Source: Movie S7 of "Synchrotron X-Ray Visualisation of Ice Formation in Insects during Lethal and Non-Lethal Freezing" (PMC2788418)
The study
The authors cool intact fly larvae on a synchrotron beamline and film ice forming inside them, comparing diapausing and non-diapausing Chymomyza amoena with Drosophila melanogaster.

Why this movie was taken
It is the D. melanogaster example of freezing at a relatively low sub-zero temperature. A feeding third-instar larva (wild-type Berlin K) hangs from a thermocouple in an air-filled chamber cooled from 0 towards −30°C at 0.5°C/min; freezing began at −21.6°C. Left: 2D phase-contrast x-ray image (15 keV), a projection through the whole body, with no stain or marker; air-filled tracheae are clearly visible, most soft tissues are not. Right: subtraction image; white marks pixels that differ from the previous frame, through ice formation or movement. The dark object at upper left is probably the thermocouple (unlabelled here). Captured at about 3.3 Hz, played at 9 frames/s (about 3× normal speed). No clock or scale bar is visible in the frames supplied.

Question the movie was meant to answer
What changes can be seen in the larva as it freezes, where, and over what time?

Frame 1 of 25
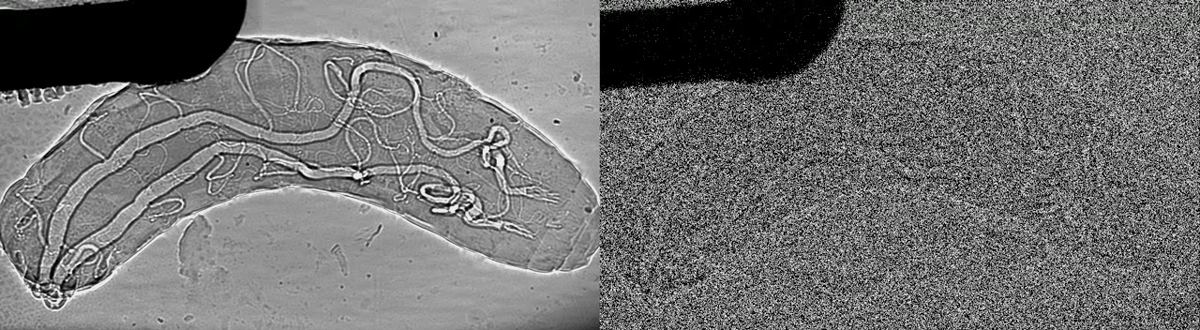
This feeding *Drosophila* larva is a water-filled sac: a thin cuticle and body-wall muscle enclose haemolymph, in which gut, fat body and other organs lie. Air reaches them through two dorsal tracheal trunks. These are wide where they converge on what are probably the posterior spiracles at the lower end, and they narrow toward the probable head, where they coil and end in finger-like branches near the anterior spiracles. Finer side branches loop out to the tissues. Air against liquid gives the contrast, so the tracheae stand out while gut and fat body are almost invisible.

An insect's body water can stay liquid well below its melting point until an ice nucleus forms. Ice growth then releases heat, concentrates solutes in the remaining liquid and can deform tissue. In other work, *D. melanogaster* larvae do not survive internal freezing. The experiment asks where ice appears in this larva, and how fast it spreads.

For now the larva appears still unfrozen, and probably deeply supercooled given the −21.6°C onset. Its soft tissue has a smooth, even texture, its tracheae are open and intact, and the subtraction shows only scattered noise, with no coherent patch of ice growth or body movement.

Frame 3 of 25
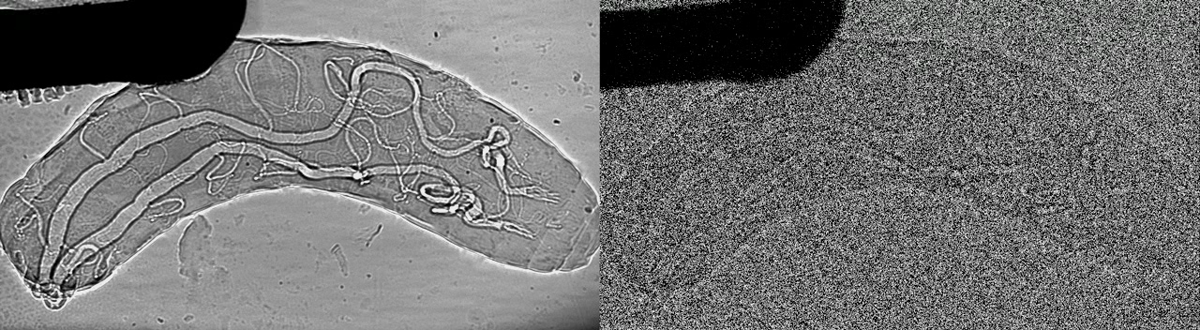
The larva shows no freezing yet: its body water still appears liquid and, this close to the onset, probably supercooled. The tracheal trunks, coils and fine loops keep their course and width, and the soft tissue between them stays even-textured. The subtraction's faint lines along the tracheae and body wall come and go no more strongly than between neighbouring frames, so they fit a tiny shift of the whole image better than ice.

The larva also makes no visible body-wall or gut contraction. That fits chill coma, in which cold silences insect nerve and muscle, known from other work to set in well above −20°C, although this short stretch cannot prove it. A still larva helps here, because muscle movement would also light up the subtraction. A coherent patch of change appearing now would therefore more probably mean ice, or tissue being pushed by it.

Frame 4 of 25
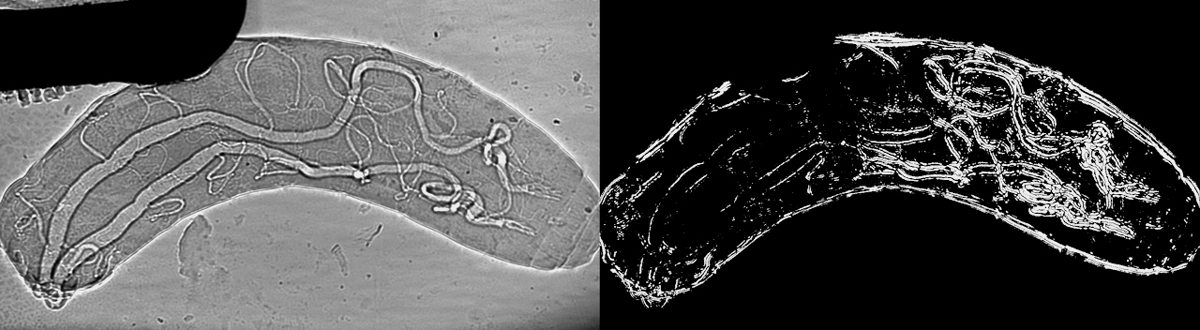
The larva abruptly shifts and its cuticle tightens, probably the first mechanical sign of freezing. The folds along both flanks flatten within one frame, leaving a smooth wall, as if the body had filled out. The head swings toward the outer side of the body's curve and slightly forward, by roughly 0.6% of body length, while the tail barely moves. Specks in the surrounding air stay put, so the animal moved, not the camera. The subtraction therefore outlines walls and tracheae as paired lines, most densely around the anterior coils and loops and faintly along the posterior trunks.

Ice growing in strongly supercooled haemolymph could spread within a fraction of a second, and its expansion would raise internal pressure. A curved, pressurised tube tends to straighten, which fits the head's direction. A muscle twitch could also bend the body, but is less likely at this temperature and would not obviously smooth the cuticle. The outlines do not locate the ice: the head may simply swing more freely than the part near the thermocouple. The tracheae look open and mostly keep their course, and no distinct ice front is visible in the soft tissue.

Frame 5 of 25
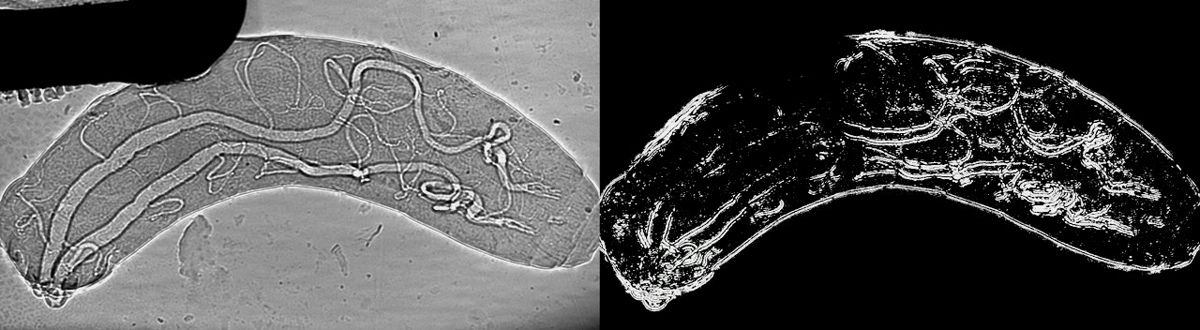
Ice has probably now formed through much of the larva: its soft tissue, smooth before the jolt, has turned finely grainy in a third of a second. The grain crosses mid-body and is already appearing in the head and toward the tail, while the surrounding air keeps its texture. Many small boundaries between ice and remaining liquid would bend x-rays this way. The grain covers a wide region at once instead of following a single sharp front, so an ice network probably spread faster than the frames can sample.

The larva is still deforming, and its tail now joins in. The posterior spiracles, trunk bases and nearby wall give thick paired edges as the tail, like the head, swings toward the outer side of the curve. Both ends rising relative to the middle means the body is straightening, not swinging as one rigid piece. Expanding ice raising the haemolymph pressure could do this better than a brief twitch. The mid-body beside the thermocouple hardly moves, held by the probe or already stiffened by its ice. The main tracheae remain open.

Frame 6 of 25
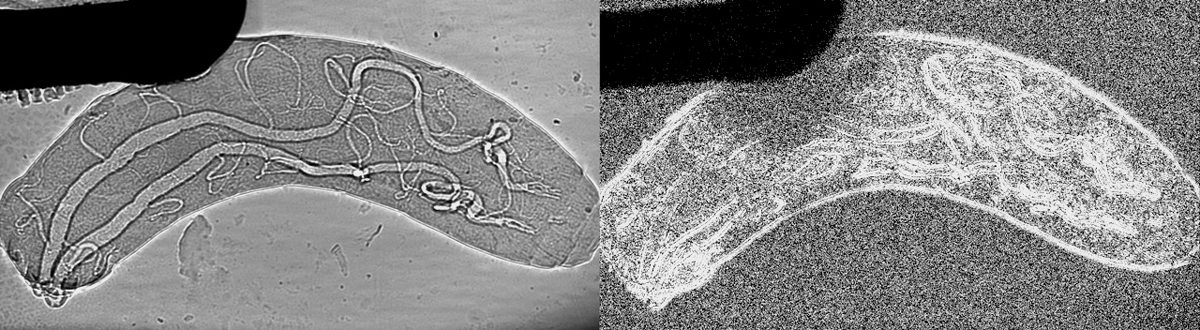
The larva's ice grain thickens while its movement weakens. In mid-body the grain is already close to its full strength, and the pattern of grain barely rearranges from the previous frame. In the head it is still strengthening and reshuffling, so an ice network has probably set first in the middle.

Both ends still shift, but by smaller steps: the head tip moves about a tenth as far as in the first jolt. Background noise has returned to the subtraction, as expected if its contrast is scaled to weaker differences, so the brighter field does not mean that the whole body has just frozen.

The subtraction still follows the wall, the posterior trunks and spiracles, and the anterior coils, but the soft tissue around the anterior tracheae, and less strongly toward the tail, now changes more than the air outside. There it probably mixes growing ice with displaced tissue. Movement persisting into a third sampled frame fits continuing expansion, although passive settling could contribute. The larger tracheae remain open and continuous.

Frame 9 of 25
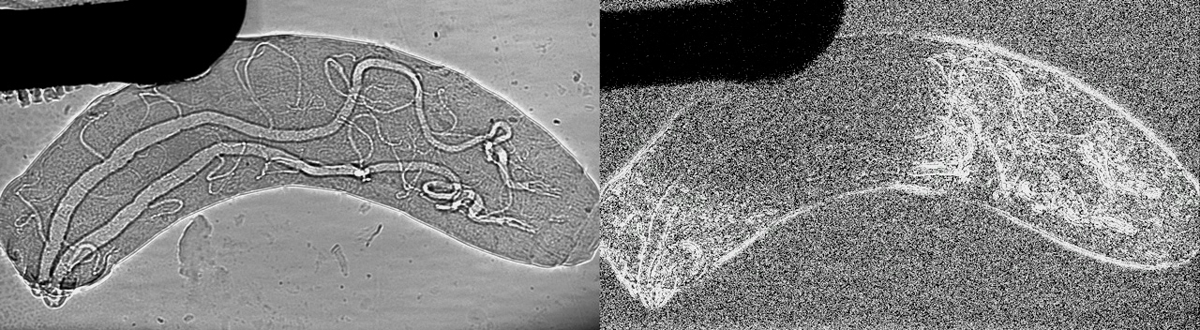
The larva's mid-body is falling still while both ends keep changing, because the ice grain there has become fixed. The quiet zone, at first beside the thermocouple, has spread across the body's full depth and toward both ends, leaving a fairly abrupt border at the tracheal bend ahead of mid-body. Behind that border the grain no longer gains contrast and keeps the same pattern from frame to frame, so the stillness probably reflects a stiff ice scaffold. On the head side, grain is still strengthening and tracheae and soft tissue still move, most densely near the border. The tail's active region has shrunk toward the spiracles.

This took about a second if each frame is one capture. Motion fading around a probe-held anchor could look similar, but should taper more smoothly and would not by itself make grain.

The grain already ahead of the border means that the border does not mark ice's first arrival. It more probably marks where enough ice has grown to lock the tissue. The body wall still shifts, mainly toward the head, perhaps pushed by expanding ice, and the larger tracheae stay open.

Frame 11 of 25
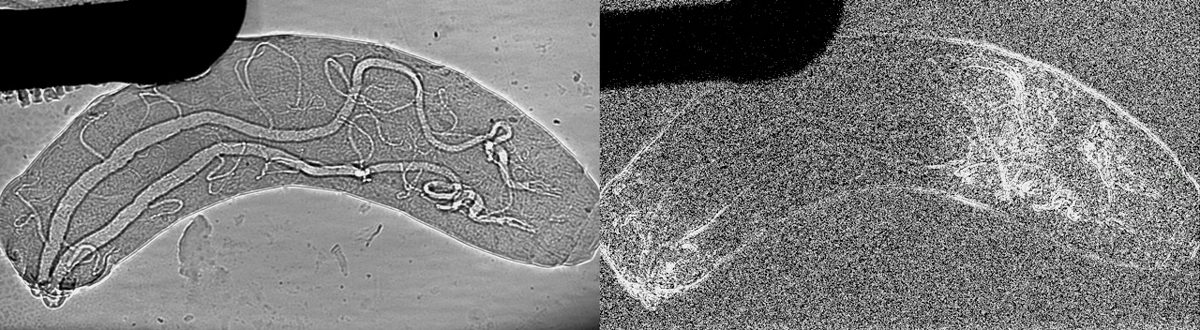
The larva's ice-stiffened zone is creeping toward both ends. Over roughly 0.6 s, if each frame is one capture, its head-side border advances slightly past the tracheal bend. Changing tissue gathers into a belt just ahead of the border, where the ice grain is still strengthening, while the head tip quietens. The tail's active region retreats toward the spiracles. A slow advance with the strongest change at its edge fits ice thickening better than motion simply dying away.

One posterior trunk also yields. Between two frames the ventral trunk (the one nearer the inside of the body's curve) narrows near the tail by about 6%, because the wall facing its partner steps inward while the other wall stays put. The narrowing remains in the next frame. Late-freezing fluid or expanding ice between the trunks probably presses on that wall, although a sudden release of local strain could also move it. The partner trunk changes along its facing edge too, but by too little to measure as narrowing. Both stay open, so their cuticle resists collapse.

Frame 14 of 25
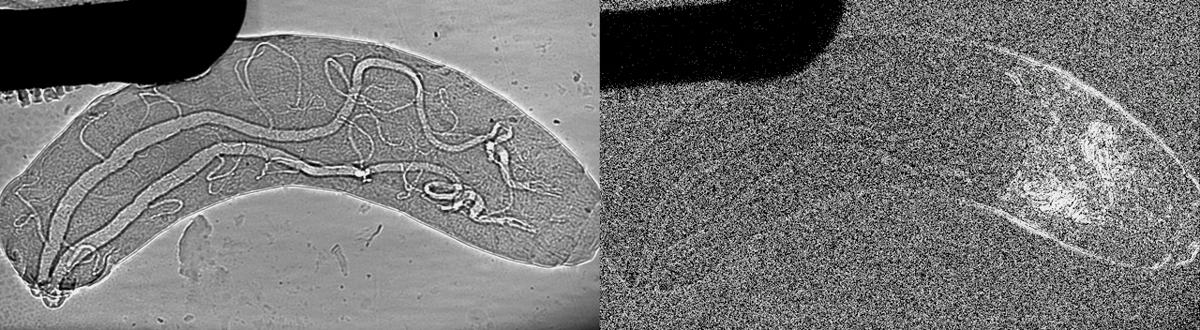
The larva's tail has probably frozen firmly enough to stop moving, leaving the head end as the last deformable part. The spiracles and nearby wall were still shifting about 0.6 s before this frame. They then dropped almost to background within a single sampled step, while the anterior coils and branches kept moving. Fading motion around a common anchor should not silence one end so abruptly, so stiffening probably spread both ways from mid-body and finished first in the tail.

On the head side, the still zone advances past the tracheal bend to the edge of the coiled anterior tracheae, roughly a tenth of the visible body length in about 0.9 s. The head ahead of it is already full of grain, now near its strongest, so what advances is locking of the tissue, not the first ice.

The pressure there is enough to damage a trachea. The loop of the dorsal anterior trunk abruptly loses the bright air space at its outer bend in one frame and keeps only a thin dark line, as if pinched flat or filled with liquid. The larger trunks remain open. Expanding ice is probably driving the remaining liquid headward and stretching the cuticle.

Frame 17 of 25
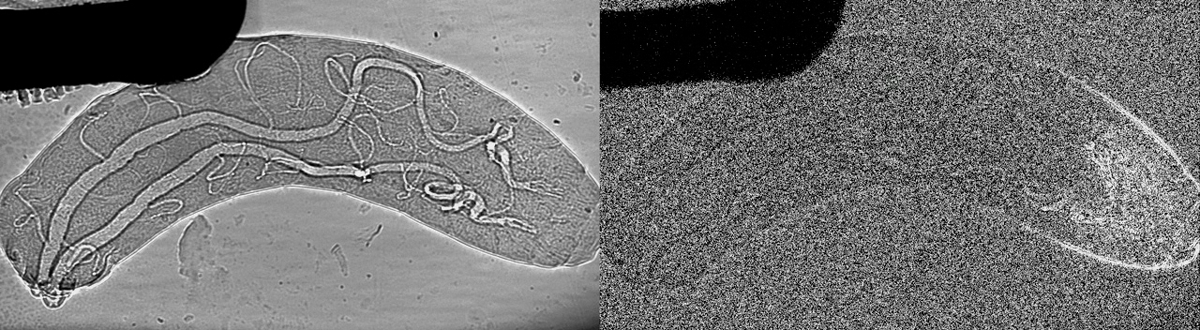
The larva's still, ice-stiffened zone now sweeps through the anterior tracheae, leaving mainly the head tip deformable. Within about 0.9 s, if each frame is one capture, the coils quieten from their mid-body side first, most sharply in the last step, until only faint traces of coils and finger-like branches change. The soft tissue ahead of them changes diffusely as its grain rearranges, and the wall around the head tip is outlined. The tail stays quiet, so its stillness was not a pause.

The head tip is not just swinging outward any more: it creeps forward, by about a thousandth of body length, and starts to settle back toward the inner side of the curve. That fits expanding ice pushing the last soft tissue toward the tip, although relaxation of the earlier bend could contribute.

Fine tracheal branches beside the dorsal coil fade into the grain during this interval, probably compressed, flooded or simply hidden by ice. The pinched loop of the dorsal trunk does not reopen. The wider trunks and the stout finger-like branches still hold air.

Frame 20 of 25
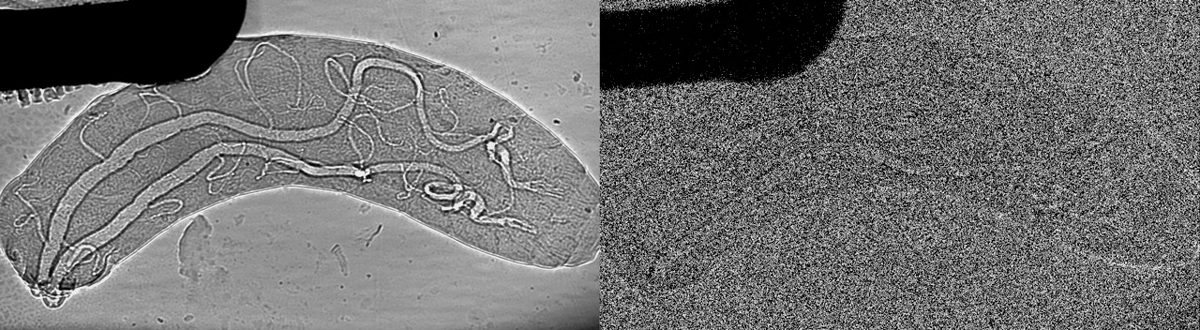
The larva's head is the last part to lose motion, probably because the stiffening that began at mid-body has now reached the tip. Over about 0.9 s, if each frame is one capture, change in the soft tissue and finger-like anterior branches fades first, and the grain there takes on a fixed pattern, as it did earlier in mid-body. The head wall is still outlined when the interior is almost at background, then it fades too, leaving only a faint trace on the inner side of the body's curve. The cuticle may be settling under the last pressure from expanding ice, but an air-bounded edge also reveals smaller movements than soft tissue does, so this need not mean the centre froze first.

The disturbance has lasted roughly 5 s since the first jolt. Released heat typically slows further freezing, so concentrated liquid probably persists within the ice scaffold. The wide trunks remain open, but the loop of the dorsal anterior trunk stays pinched. Cell injury cannot be judged here.

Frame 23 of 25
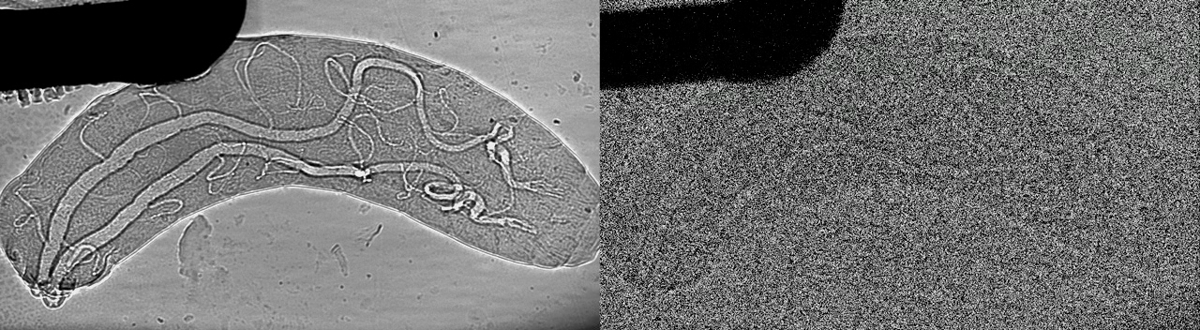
The larva has come to rest along its whole length, so the fast, body-deforming phase of freezing is probably over. The last trace of head-wall movement disappears within about 0.3–0.6 s, if each frame is one capture. What remains are faint lines along tracheae and wall that flicker between frames, as they did before the first jolt, with no renewed motion at either end. The ice grain fills the soft tissue and no longer changes.

This stillness does not mean all the water is frozen. From the heat that ice releases, supercooling of about 20°C can pay for turning only roughly a quarter of the water to ice before the body warms close to its melting point. Further ice would then grow only as fast as heat leaks away, probably over minutes, too slowly to show between successive frames. The wide tracheal trunks remain open, though the dorsal anterior loop stays pinched and fine branches beside it can no longer be followed. Whether that matters for survival is unknown: lethal damage more probably lies in cells this image cannot resolve.

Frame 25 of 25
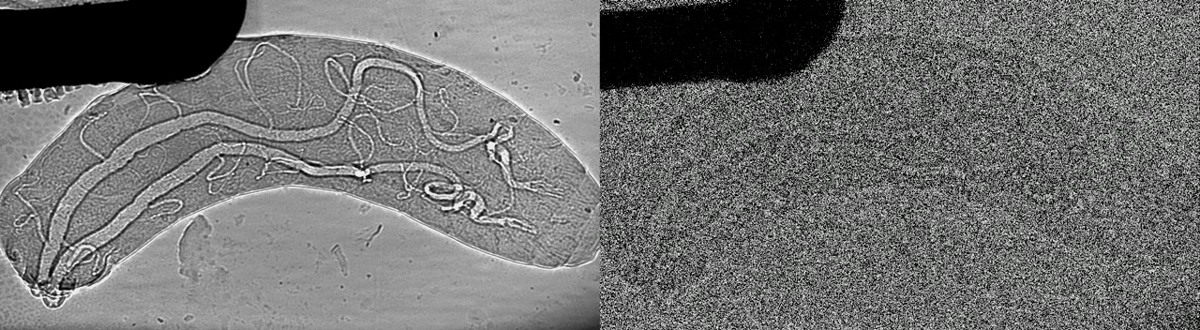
The larva stays at rest over these last 0.6 s or so, if each frame is one capture. Faint traces appear along the posterior trunks in one frame and along a mid-body trunk in the next, but none persists or spreads, so they are no more than flicker. Neither end moves again, so the stillness was not a brief pause in freezing.

The larva's visible response is therefore one episode of about 5 s: a jolt that tightened the cuticle and straightened the body, ice grain appearing through the soft tissue, then stiffening from mid-body to the tail and finally the head. Slower ice growth may continue unseen.

The body does not look as it did before freezing. Its tissue is grainy where it was smooth, with fine-scale contrast about doubled at mid-body and a little more than doubled in the head. Its flanks have lost their folds, and the head rests about 1% of body length from where it began. The ventral posterior trunk is slightly narrower, and the dorsal anterior loop remains pinched. Most wide tracheae still hold air, which says little about the tissues around them. Death of this larva is expected from other work, but is not shown here.

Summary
A feeding *Drosophila* larva is a cuticle-bound sac of haemolymph and organs, supplied by air-filled tracheae. Deeply supercooled body water freezes abruptly once ice nucleates. Growing ice expands, releases heat and concentrates the remaining liquid.

Times assume one capture per frame (about 0.3 s). The larva stayed still until about 0.9 s (frame 4), when its flank folds flattened and its head swung toward the outer side of the body's curve; by frame 5 the tail followed, so the body straightened slightly. Fine grain, probably ice, appeared across the soft tissue by frames 5–6. It reached full strength first at mid-body and at about frame 13 in the head. Mid-body had quietened by frame 9 (about 2.4 s), and the stillness spread both ways. The tail stopped at frames 13–14 (about 4 s), the anterior tracheae by about frame 17 (5 s), and the head wall last, around frame 20 (6 s). The larva then stayed at rest. The wide trunks stayed open, but the ventral one narrowed near the tail (frame 10), and the loop of the dorsal anterior trunk was pinched or filled (frame 12). Slower freezing probably continued unseen.

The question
The movie largely answers it. The projection shows smooth tissue turning grainy within about 0.6 s of the jolt, while the air around it does not change. The subtraction shows how deformation and rearrangement end: mid-body, then tail, then head, all within roughly 5 s.

That the grain is ice is an inference, but a strong one: it starts with the jolt, stays, and also appears in the study's other freezing larvae. Subtraction alone mixes ice formation with movement. The nucleation site, whether ice enters cells, the affected organs, the amount of ice and survival remain unresolved.

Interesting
1. Ice grain reached the head seconds before the head stopped moving, while the still zone advanced only about a tenth of the body in 0.9 s (frames 11–14). A thin ice network may have spread in under a second, then thickened until it locked each region. Supercooling probably sets the pace: in the study's *D. melanogaster* larva freezing from −4.2°C (Movie S4), one patch of tissue kept gaining grain for roughly 30 s. Confidence: high for the order, moderate for the explanation. Test: kilohertz x-ray imaging with simultaneous thermal imaging.

2. Stillness began beside the thermocouple. In a non-diapausing *C. amoena* larva freezing at −17.3°C (Movie S6), a whole-body jolt was also followed by a band of change moving away from the probe. The probe may nucleate ice, draw off heat or simply hold the body. Confidence: high for the location, low for the cause. Test: move the probe to the head or tail, or record without contact, and see whether the pattern follows.

3. Freezing deformed tracheae unequally. The ventral posterior trunk lost about 6% of its width in one step as the wall facing its partner moved inward, and never recovered. The dorsal anterior loop lost the air space at its bend. Spiral cuticular ridges (taenidia) may protect straight, wide trunks better than tight bends. Confidence: high for the changes, low for the cause. Test: fast tomography to separate pinching from flooding, and comparison with larvae whose taenidia are weakened.

